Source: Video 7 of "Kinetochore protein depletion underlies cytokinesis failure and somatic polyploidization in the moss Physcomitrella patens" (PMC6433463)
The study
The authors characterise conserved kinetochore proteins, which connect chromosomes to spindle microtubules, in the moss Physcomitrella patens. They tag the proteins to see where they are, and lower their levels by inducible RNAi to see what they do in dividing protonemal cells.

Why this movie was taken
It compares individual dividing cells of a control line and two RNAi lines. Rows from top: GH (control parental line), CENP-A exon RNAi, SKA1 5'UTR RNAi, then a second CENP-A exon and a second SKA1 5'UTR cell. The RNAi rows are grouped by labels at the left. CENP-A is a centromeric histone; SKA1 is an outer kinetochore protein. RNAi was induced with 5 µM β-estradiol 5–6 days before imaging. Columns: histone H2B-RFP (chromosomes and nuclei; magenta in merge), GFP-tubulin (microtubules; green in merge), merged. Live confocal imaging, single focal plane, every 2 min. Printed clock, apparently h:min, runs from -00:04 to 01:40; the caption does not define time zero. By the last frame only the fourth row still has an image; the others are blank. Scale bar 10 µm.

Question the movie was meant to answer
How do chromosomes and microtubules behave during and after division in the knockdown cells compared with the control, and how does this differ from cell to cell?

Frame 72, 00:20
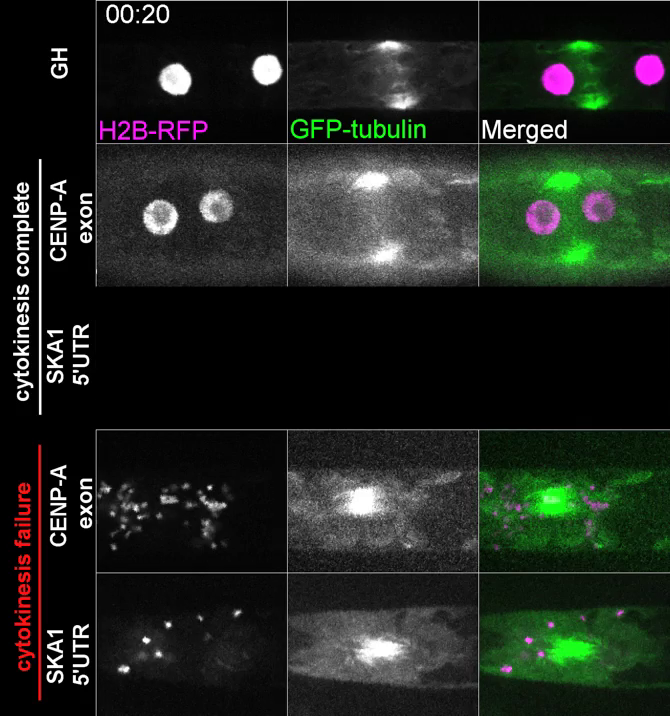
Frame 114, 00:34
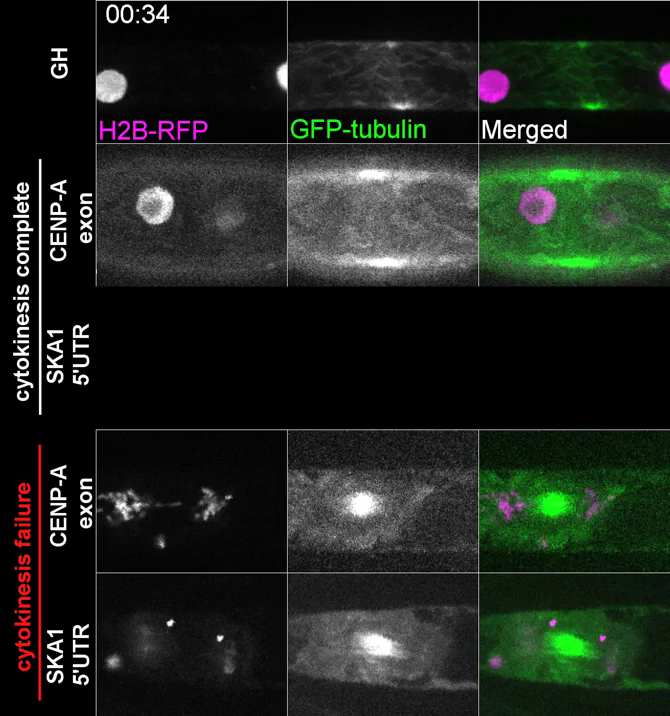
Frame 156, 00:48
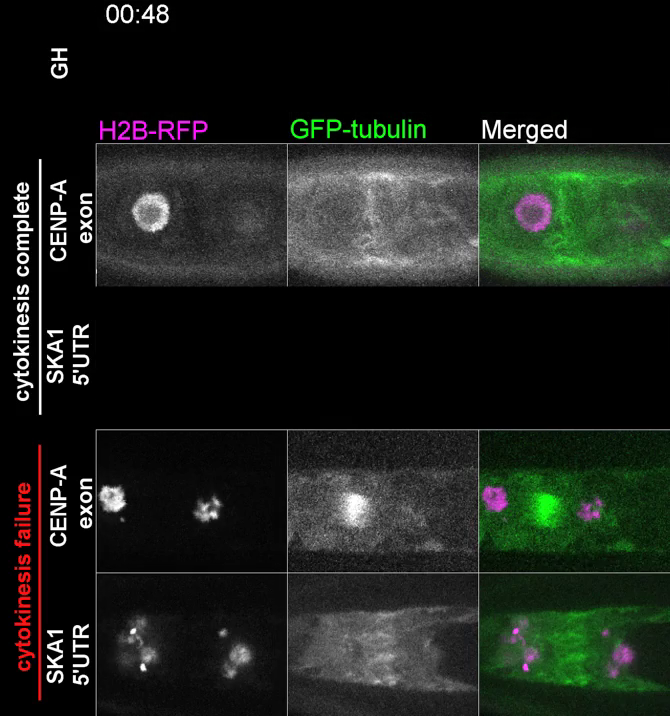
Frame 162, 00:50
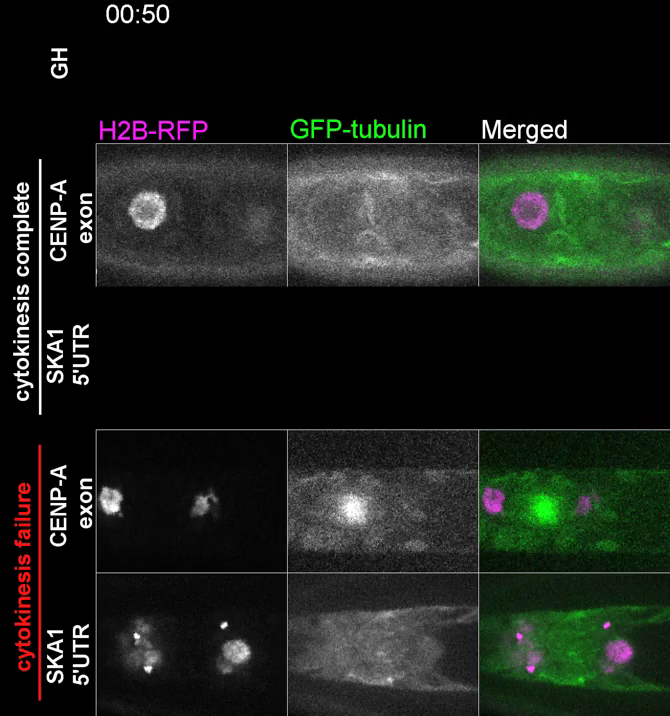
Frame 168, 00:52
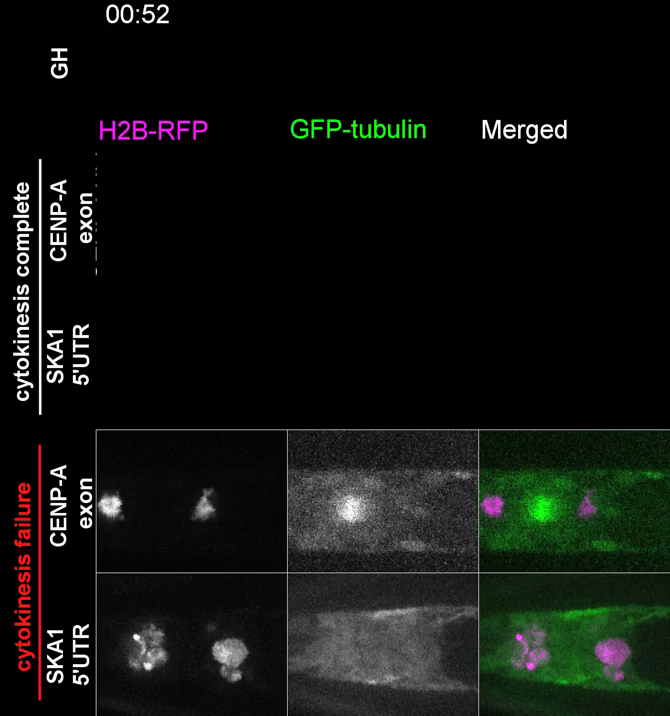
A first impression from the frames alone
Scattered chromosomes regather late into two clusters. Seen: dozens of separate specks spread along the cell at 00:22, yet by 00:34-00:42 they collect into two tight, unequal groups flanking the tubulin. No microtubule fibres are resolved around the outlying specks. Inference: a poleward or clustering process seems to work despite CENP-A depletion. It could use residual kinetochores, chromosome-arm motors, actin, or chromosome adhesion at mitotic exit. This is a second, late phase of segregation that scattering alone would not predict.

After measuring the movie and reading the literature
Strewn moss chromosomes draw together before nuclei re-form
In one moss cell short of a centromere protein, chromosomes lie scattered on both sides of the division machinery for about twenty minutes and then pull together within about twelve minutes into two unequal lumps that become nuclei.

What causes the gathering was not tested and cannot be tested with these movies: they are single planes every 2 minutes, without kinetochore, actin or membrane markers and without drug treatment. What follows separates what is seen from what is guessed.

SEEN. A normal moss division, and a mildly affected CENP-A RNAi cell, turn one plate into exactly two bodies by 00:04. The second CENP-A RNAi cell spills its chromosomes along the cell: 28 objects at 00:18, 23 at 00:22-00:24. They draw together to 13 at 00:32, 8 at 00:34 and 2 at 00:42, and each cloud shrinks to less than half its radius. The first reader's observation stands. A pure focus shift is unlikely, since intermediate stages are seen and there is no early glow. In-plane signal does rise by up to 24%, so some exchange with other planes is possible.

The interpretation needs trimming. The two sides were populated by 00:12 (48% left, 27% right), long before gathering, so this is not a separate second segregation. Late on, inner chromosomes move outward and each cloud collapses sideways. The outermost do not clearly come back: the left limit hardly changes and the right one ends no lower than it began. That pattern fits clustering, and also slow focusing towards a pole. One lower group seems to cross to the left cluster at about 0.9 um/min; its identity is inferred, and its crossing accounts for part of the apparent right-hand contraction.

REPEATS. Of five scattered RNAi cells, one gathers clearly, one partly (Video 6 CENP-A), one looks similar by eye but could be ordinary late anaphase (Video 8 SKA1), one is confounded by focus (row 5), and one goes against it: the CENP-X cell decondenses while scattered. The event is real in one cell and not general.

INFERRED. I lean to clustering at mitotic exit (45%), because it comes just before smooth nuclei form and acts on both clouds, over delayed poleward movement by residual kinetochores or arm motors (30%).

PRINT. Figure 2B shows this cell scattered and later with two nuclei, and Figure 2C,D plot midzone residence. The text I searched does not describe gathering; the phenotype summary and rescue figures were not opened. Clustering at exit is known in animal cells through Ki-67, and kinetochore-independent separation in worm oocytes. What remains is one plant example of a known kind of behaviour. The deciding test is fast 3D imaging with a kinetochore marker and acute loss of microtubules or actin at about 00:25.

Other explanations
(1) Delayed poleward segregation and pole focusing by residual kinetochores or chromosome-arm motors, about 30%. For: RNAi is partial; midzone specks clear outward; clouds collapse sideways as they would towards a pole; tubulin body still bright. Against: cloud medians were already about 11 (left) and 8 um (right) out at 00:12; a group crosses sides. (2) Transport or streaming by actin or cortical microtubules, then sticking on contact, about 15%. For: the lower group at about 0.9 um/min along the cell edge. Against: nothing imaged that would carry it; the two clouds form separately. (3) Focal shift revealing ready-made clusters, about 10%. For: single plane, up to 24% rise of thresholded signal, obvious glows in row 5. Against: intermediate stages every 2 min and no early haze. (4) Panel or display artefact, <1%: fixed framing, distinct frames.

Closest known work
Nearest opened: PMC8786303 (review): in human cells Ki-67 changes from keeping chromosomes apart to clustering them at mitotic exit. Same: clustering timed to exit. Different: animal cells, known protein, exit induced by drug. What is left as new is only a plant cell in which widely scattered chromosomes do this after failed segregation, mechanism unknown. PMC6433463 (source, opened): start and end states of the same cell; gathering not described. PMC4481507 (opened): worm oocyte chromosomes separate without kinetochores along lateral microtubule bundles; relevant to rival 1, but meiotic and with resolved bundles. Abstract only: PMC2664963 (DNA beads move poleward in mouse eggs), PMC3149067 (scattering after long metaphase), PMC11835388 (BAF and Ankle2 in forming one nucleus in flies), PMC9302971 (KIF22 mutants with disturbed anaphase and some cytokinesis failure). No plant account of late gathering found in 10 searches; old plant cytology is poorly covered by this search.

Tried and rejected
First segmentation used wrong row limits, and the second included the panel border; both discarded for a check. In a check the Video 6 crop for the CENP-A cell overlapped the border and part of the CENP-X row until that row went blank (count jumps 29 to 10 between frames 204 and 207), so only values from frame 210 on are used; the CENP-X counts are noise-laden and only the images are used. Chromatid counting dropped: about 40 maxima per plane cannot be turned into chromosomes. 'Second, separate segregation phase' tested by side fractions and not supported. My earlier claim that outer chromosomes return inward was withdrawn after rereading a check, and the crossing speed corrected from 1.2 to 0.9 um/min. Row 5 not used as a replicate (focal glow). Side fractions after 00:48 not interpreted because the left cluster leaves the panel.

